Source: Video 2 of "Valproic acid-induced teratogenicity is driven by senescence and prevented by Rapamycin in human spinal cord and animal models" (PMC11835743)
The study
The authors engineer human induced pluripotent stem cells (WTC line) with a SOX10-driven genetic switch, grow them into 3D spinal cord organoids modelling the developing neural tube, and use them to study neural crest cells and how the anti-seizure drug valproic acid affects them.

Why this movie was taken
It belongs to the live imaging used to follow neural crest cells inside organoids. Cells expressing SOX10 make mMaple, a fluorescent protein that can be photoconverted from green to red; the switch also turns on permanent GFP in these cells and their descendants. Cells were segmented and tracked for the analysis. One panel with orange signal on black is shown; orange is probably photoconverted mMaple, but the caption does not say. The text describes live imaging over 6 days, but this file's duration, frame interval and scale are not given. No drug treatment is mentioned for this movie; that it is untreated is an inference.

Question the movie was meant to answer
How do the labelled cells behave over time within the organoid, and how does their movement relate to their SOX10 reporter state?

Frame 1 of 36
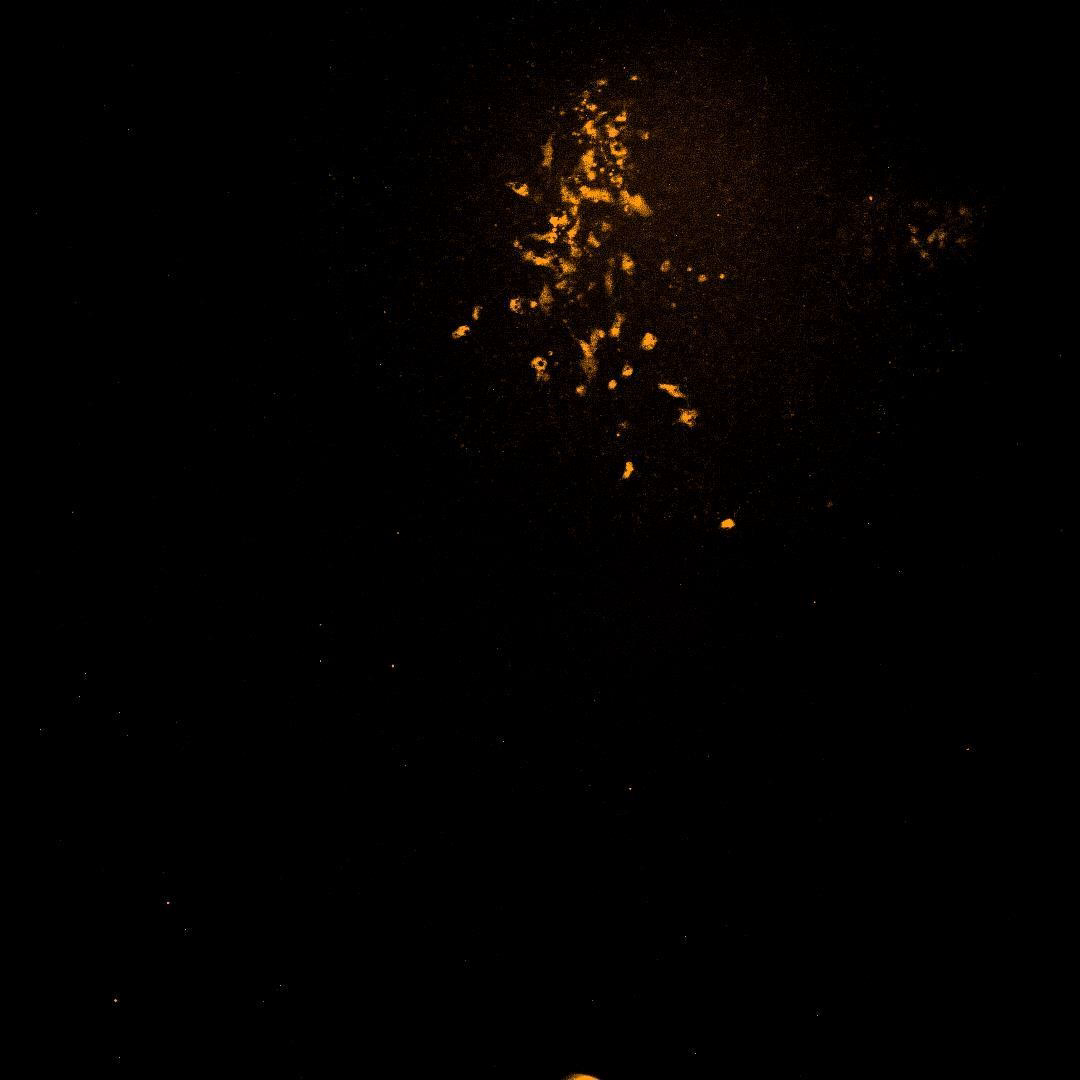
Inside this spinal cord organoid, a small population of cells carries the SOX10-linked label, while the surrounding neural tissue is essentially unseen. In embryos, neural crest cells arise at the dorsal border of the neural tube, switch on SOX10 around the time they leave the epithelium, loosen their junctions and migrate. Glia and melanocytes descended from them keep SOX10, whereas maturing neurons lose it (in mouse sensory ganglia, PMC2989948). Here SOX10 drives mMaple, and if this signal is its photoconverted form, it marks protein present at conversion: that pool should fade with turnover and division unless more mMaple is converted, while the permanent GFP (not shown) would keep the lineage marked. The experiment asks how cells move as their SOX10 state changes.

Most labelled cells crowd into one elongated cluster, with a fainter separate group across the organoid, so the converted label is regional. Single cells lie beyond the cluster's edge, some elongated or irregular and others compact and rounded, which fits crest-like cells that have already dispersed. They should not be read as the starting state, because the arrangement of cells matches the middle of the recording and this frame is out of order. Several cells have dark centres, perhaps nuclei or vacuoles excluding the protein. The small round bodies among them may be cell fragments from dying cells, or cells only partly in focus.

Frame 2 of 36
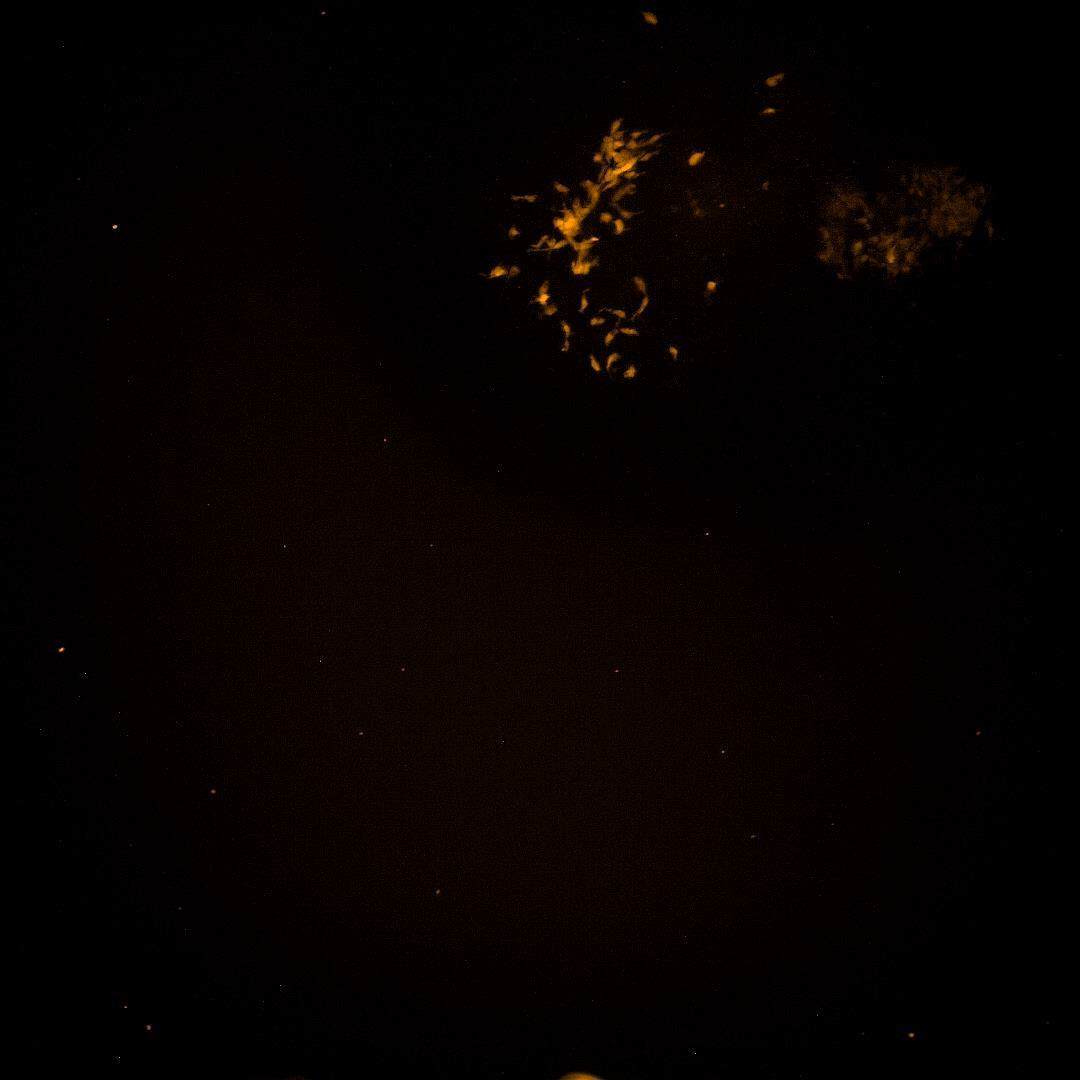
The labelled cells look mesenchymal and ready to migrate: most outside the main group are spindle-shaped or curved, with tapered ends and fine processes. Neural crest cells in other systems take this shape when actin-driven protrusions pull them through tissue, which is probably the case here. The main group forms a dense, branching cord of touching cells with two knots, separate elongated cells surround its lower end, and a few isolated cells lie between it and the second group. Frame 1 belongs to a later moment, so the differences between the two frames are not changes in this direction and no cell's path or speed can be taken from them.

The second group is a broad, hazy population that carries much less converted mMaple than the cord. Its cells are nevertheless in view, because the companion recording of the same organoid (Video1, another channel, probably GFP with unconverted mMaple) shows them sharp and about as bright as the cord. Weak SOX10 drive or little converting light there would both explain the difference. Many cells on the cord's flanks also appear only in the companion recording, so the converted label marks only part of the population.

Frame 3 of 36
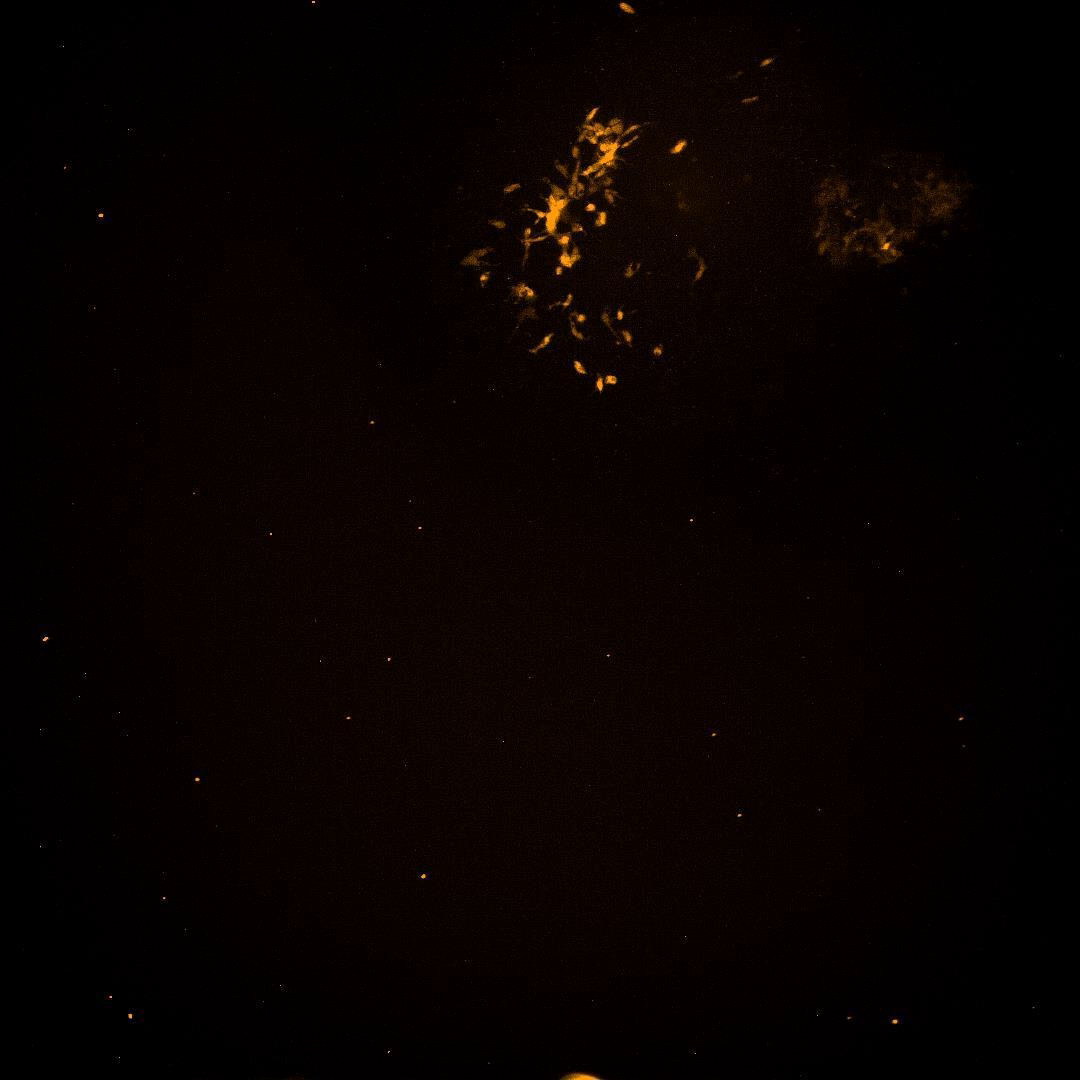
The labelled cells disperse individually while the core of their cord stays largely in place. The whole field has shifted, and once that is discounted the two dense knots hardly move, whereas several cells at the front farthest from the cord have probably gone farther outward. These matches are provisional. In other systems, crest cells crawl by cycles of protrusion and contraction, with repulsion on contact helping to spread them. The shape changes here fit such cycles: several long, curved cells below the cord are replaced by shorter bodies, some with a single trailing or leading process, while a compact cell between the two groups may have stretched out. Some compact forms could instead be cells rounding up to divide, but no division is seen.

The cord is slightly looser, with gaps between its cells. The second group keeps about the same average mMaple signal, with one brighter cell standing out, so nothing here points to cells arriving, leaving or being newly converted in that group.

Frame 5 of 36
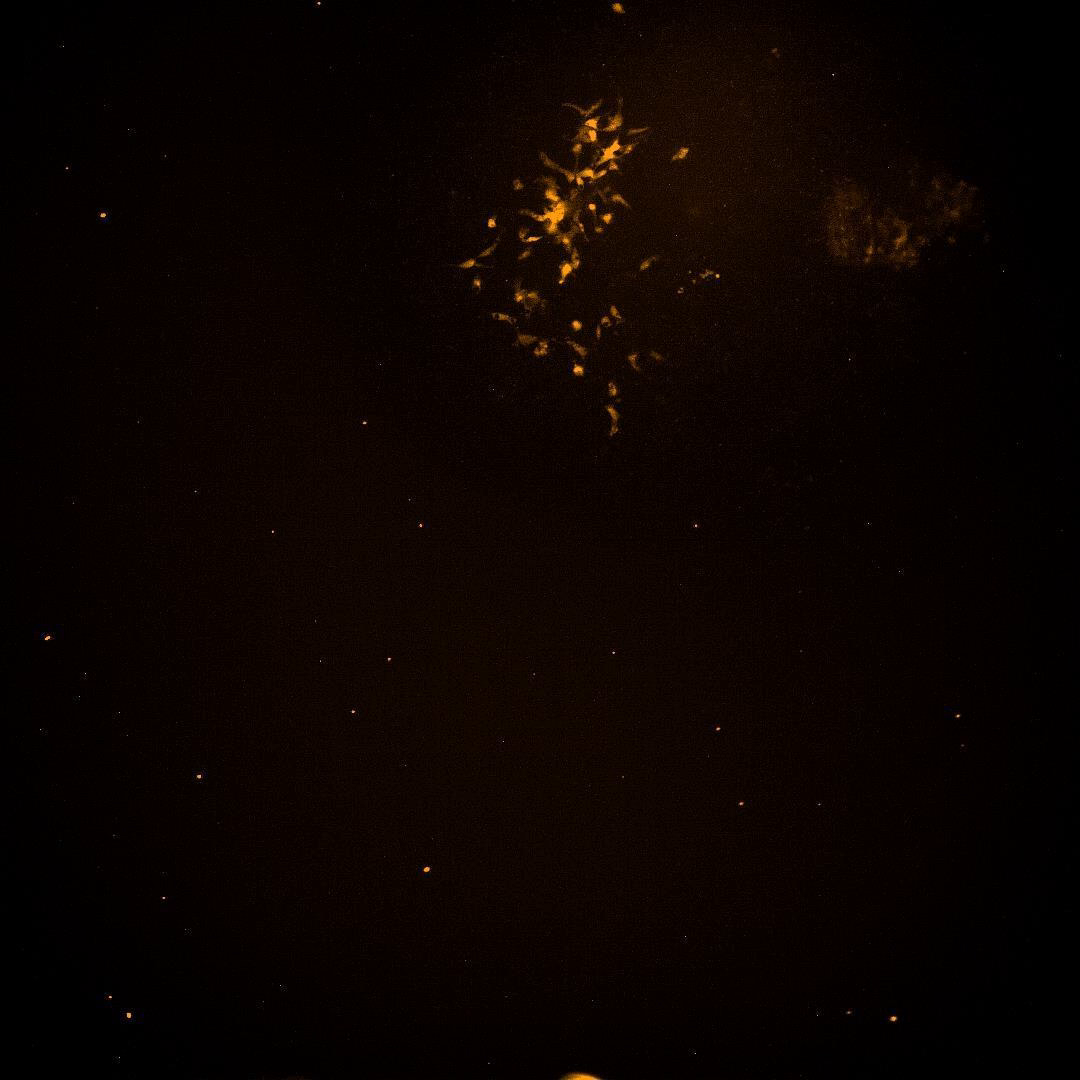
The labelled cells migrate one by one, and one front cell now shows a step of crawling. At the end farthest from the cord, one of two adjacent compact cells first sends out a long, thin process pointing away from the cord. Its body is then found farther out, roughly a cell length on, with the second cell behind it. In other systems actin drives the leading process and myosin contraction pulls the nucleus and body after it, which is probably happening here. A nearby cell and the cord's two knots stay nearly still, so this is not tissue drift. Around the knots, cells look more separate and spindly.

Between the two groups, a slender cell becomes irregular and is then replaced by a string of small round bodies. This is most likely apoptosis, although a beaded process cannot be excluded. It supports my earlier suggestion that such bodies are cell fragments, here appearing while neighbouring cells remain motile.

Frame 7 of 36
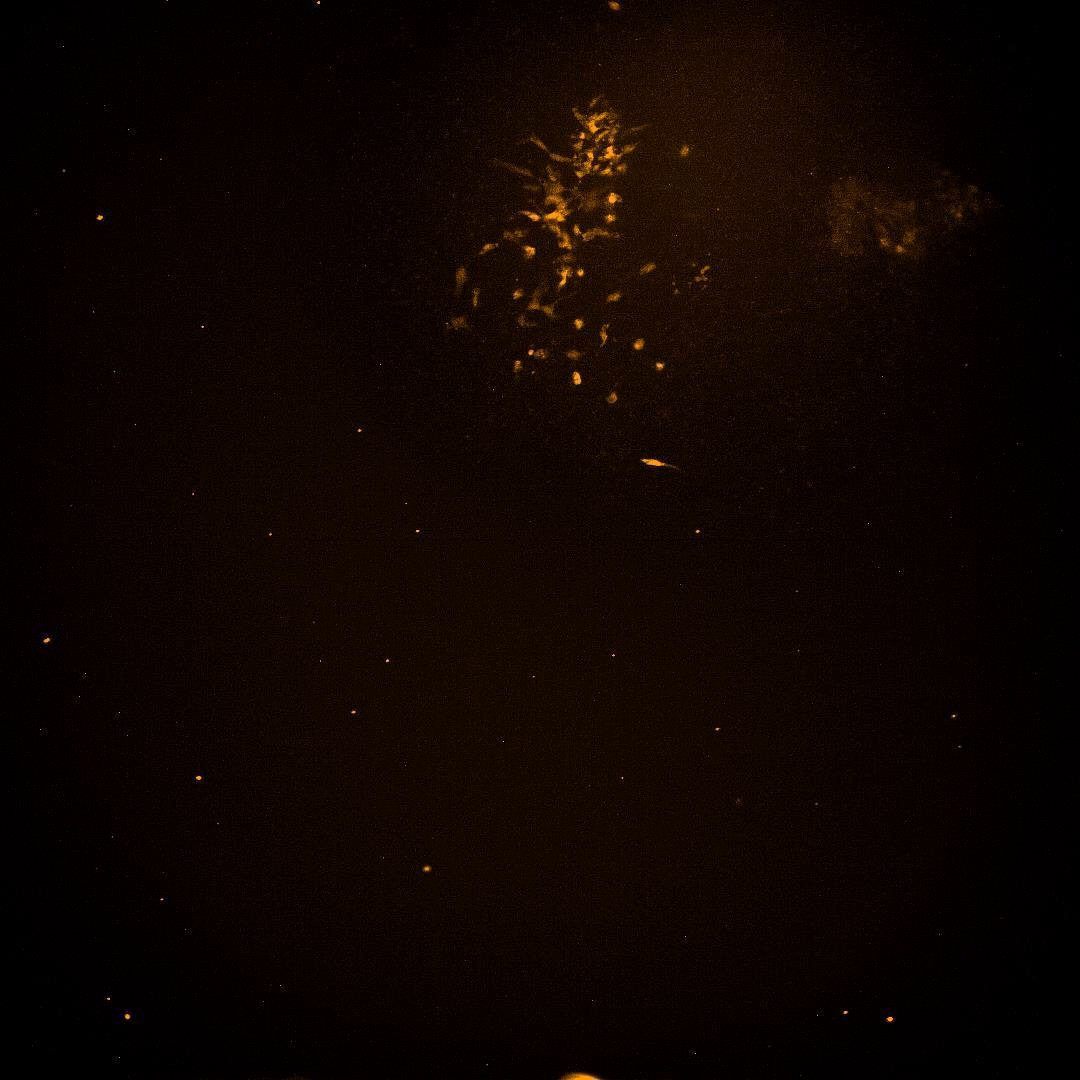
The front cell breaks away from its neighbour and migrates alone, changing course as it goes. It advances at a similar pace in both steps, turning from a path straight away from the cord to one more oblique, and becomes a slim spindle with a thin process pointing along its new course. The cell behind it barely moves beyond the small field drift, so the pair is not travelling as a chain. Repolarised actin protrusion probably steers the turn, perhaps along local matrix; contact repulsion could have started the separation. The leader's brightening more likely reflects a compact body or better focus than new SOX10 activity.

Several cells behind it become rounder, while slender cells now extend from the flank of the cord facing away from the second group, and the knots keep loosening. The small bodies between the groups have separated and rearranged without reforming a cell, which favours apoptotic fragments over a beaded process.

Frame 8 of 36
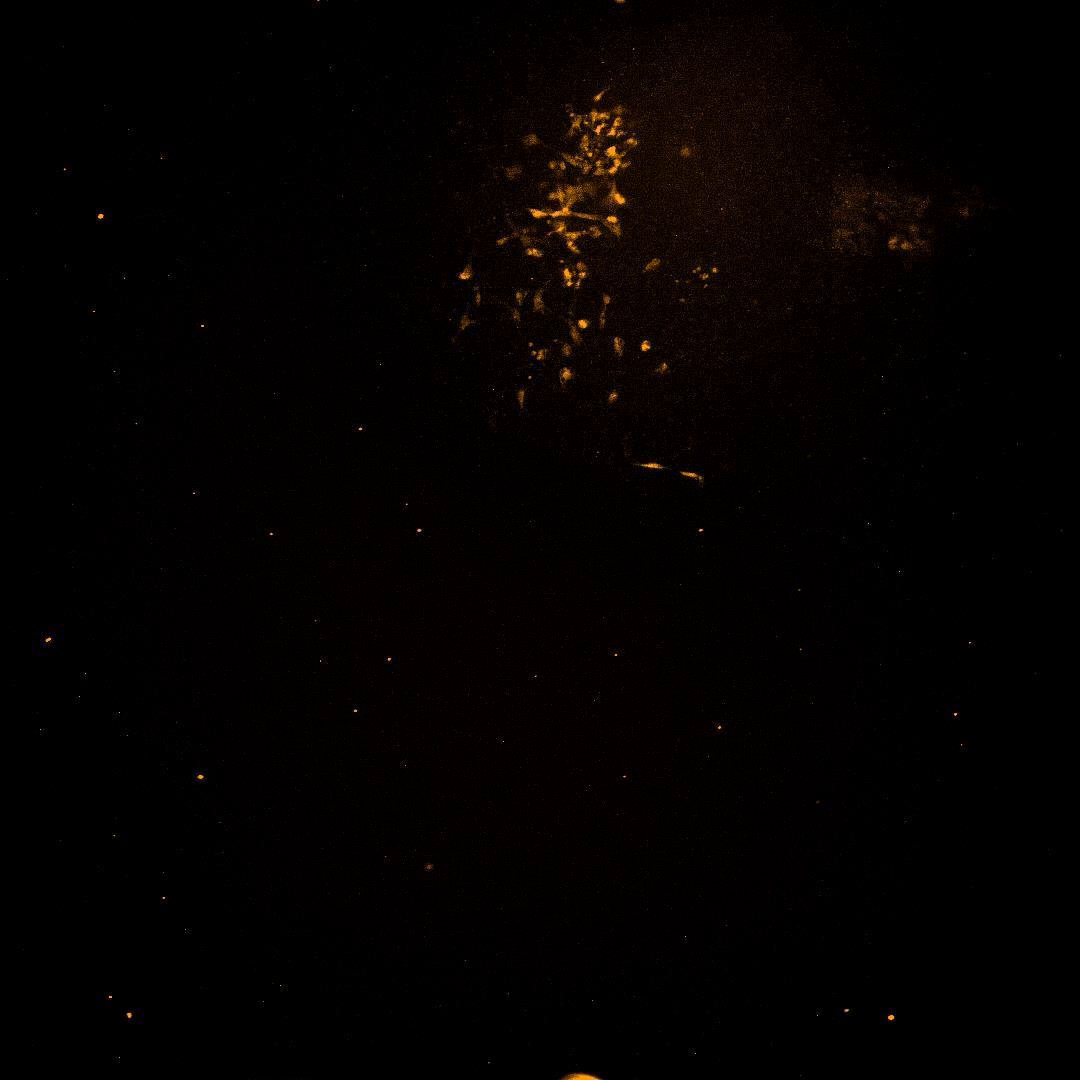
The lone front cell has probably divided while migrating. Where one bright spindle lay, two thinner, dimmer spindles now lie end to end along its line of travel. One remains close to the parent's position, and the other is about a body length ahead, with a bent tip. Two smaller cells sharing a fixed mMaple pool would look like this, and the brightening I noted earlier may partly have been the cell compacting before mitosis. The former neighbour is still in its place, so it did not catch up, but a cell rising into focus remains possible because no rounding or cleavage was captured.

Near the cord's lower knot, a long, straight process now spans between cell bodies, whereas the slender flank cells have become blunt and hazy, through retraction or loss of focus. Protrusion therefore looks transient and local. The bodies between the groups stay separate and are now rounder, consistent with apoptotic fragments not yet cleared.

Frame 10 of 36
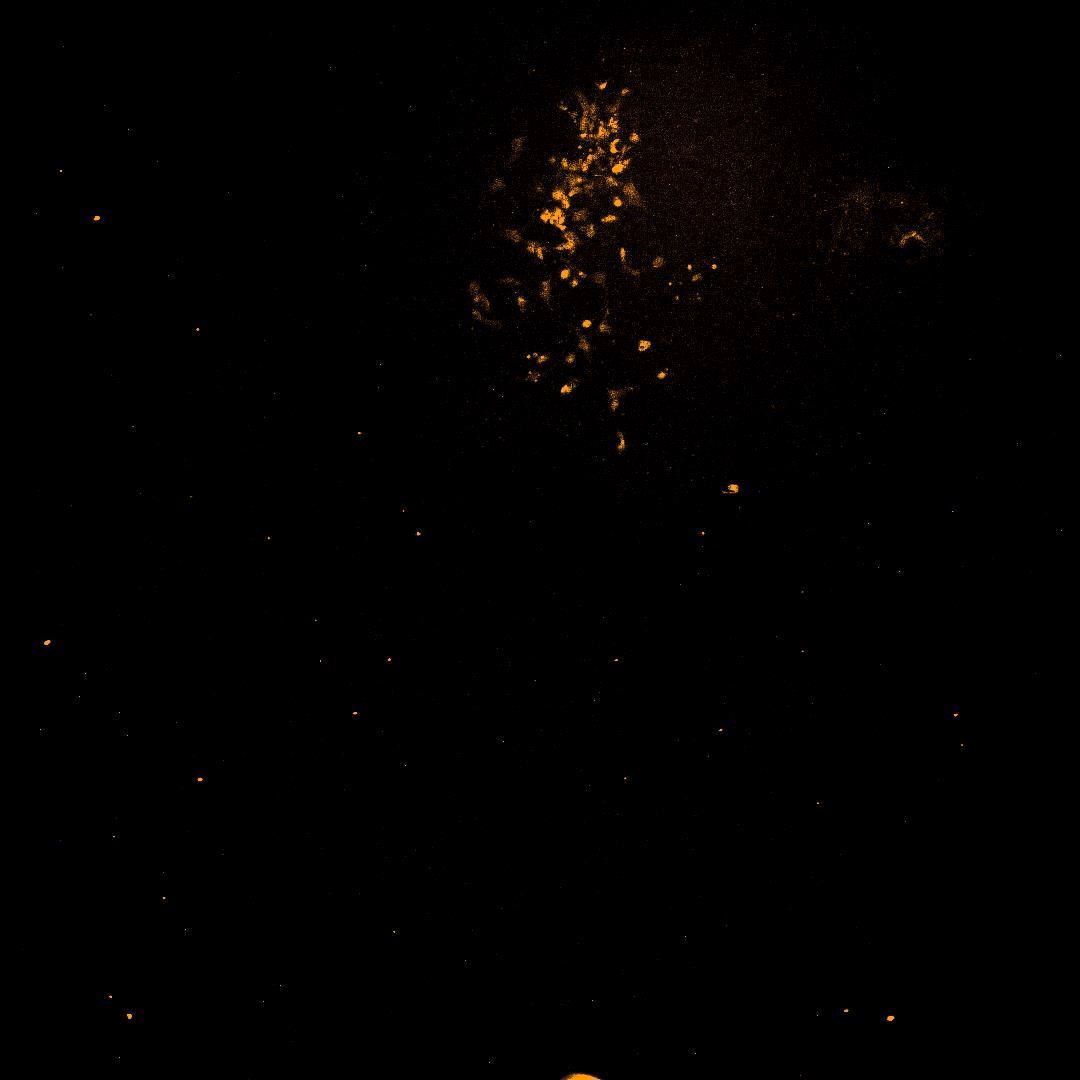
The two presumed daughter cells have moved apart in opposite directions, so the outer front advances unevenly. The leader first crawls farther outward as a slim spindle, while its partner becomes a short, branched cell and slips back. The leader then stalls, falls back slightly and ends as a compact body with a short process on its cord-facing side. The partner has probably continued back toward the cord, where a small elongated cell now lies just beyond the former neighbour, although that could be a cell newly arriving from behind. Opposite headings fit contact repulsion between sisters, as in other crest systems, but independent repolarisation would look similar.

In the cord, the long spanning process shortens and then disappears, and many cells now look blunt or rounded, consistent with contraction. Faint haze is also lost, so thin processes may simply be too dim here. The probable apoptotic fragments persist and spread slightly, suggesting slow clearance.

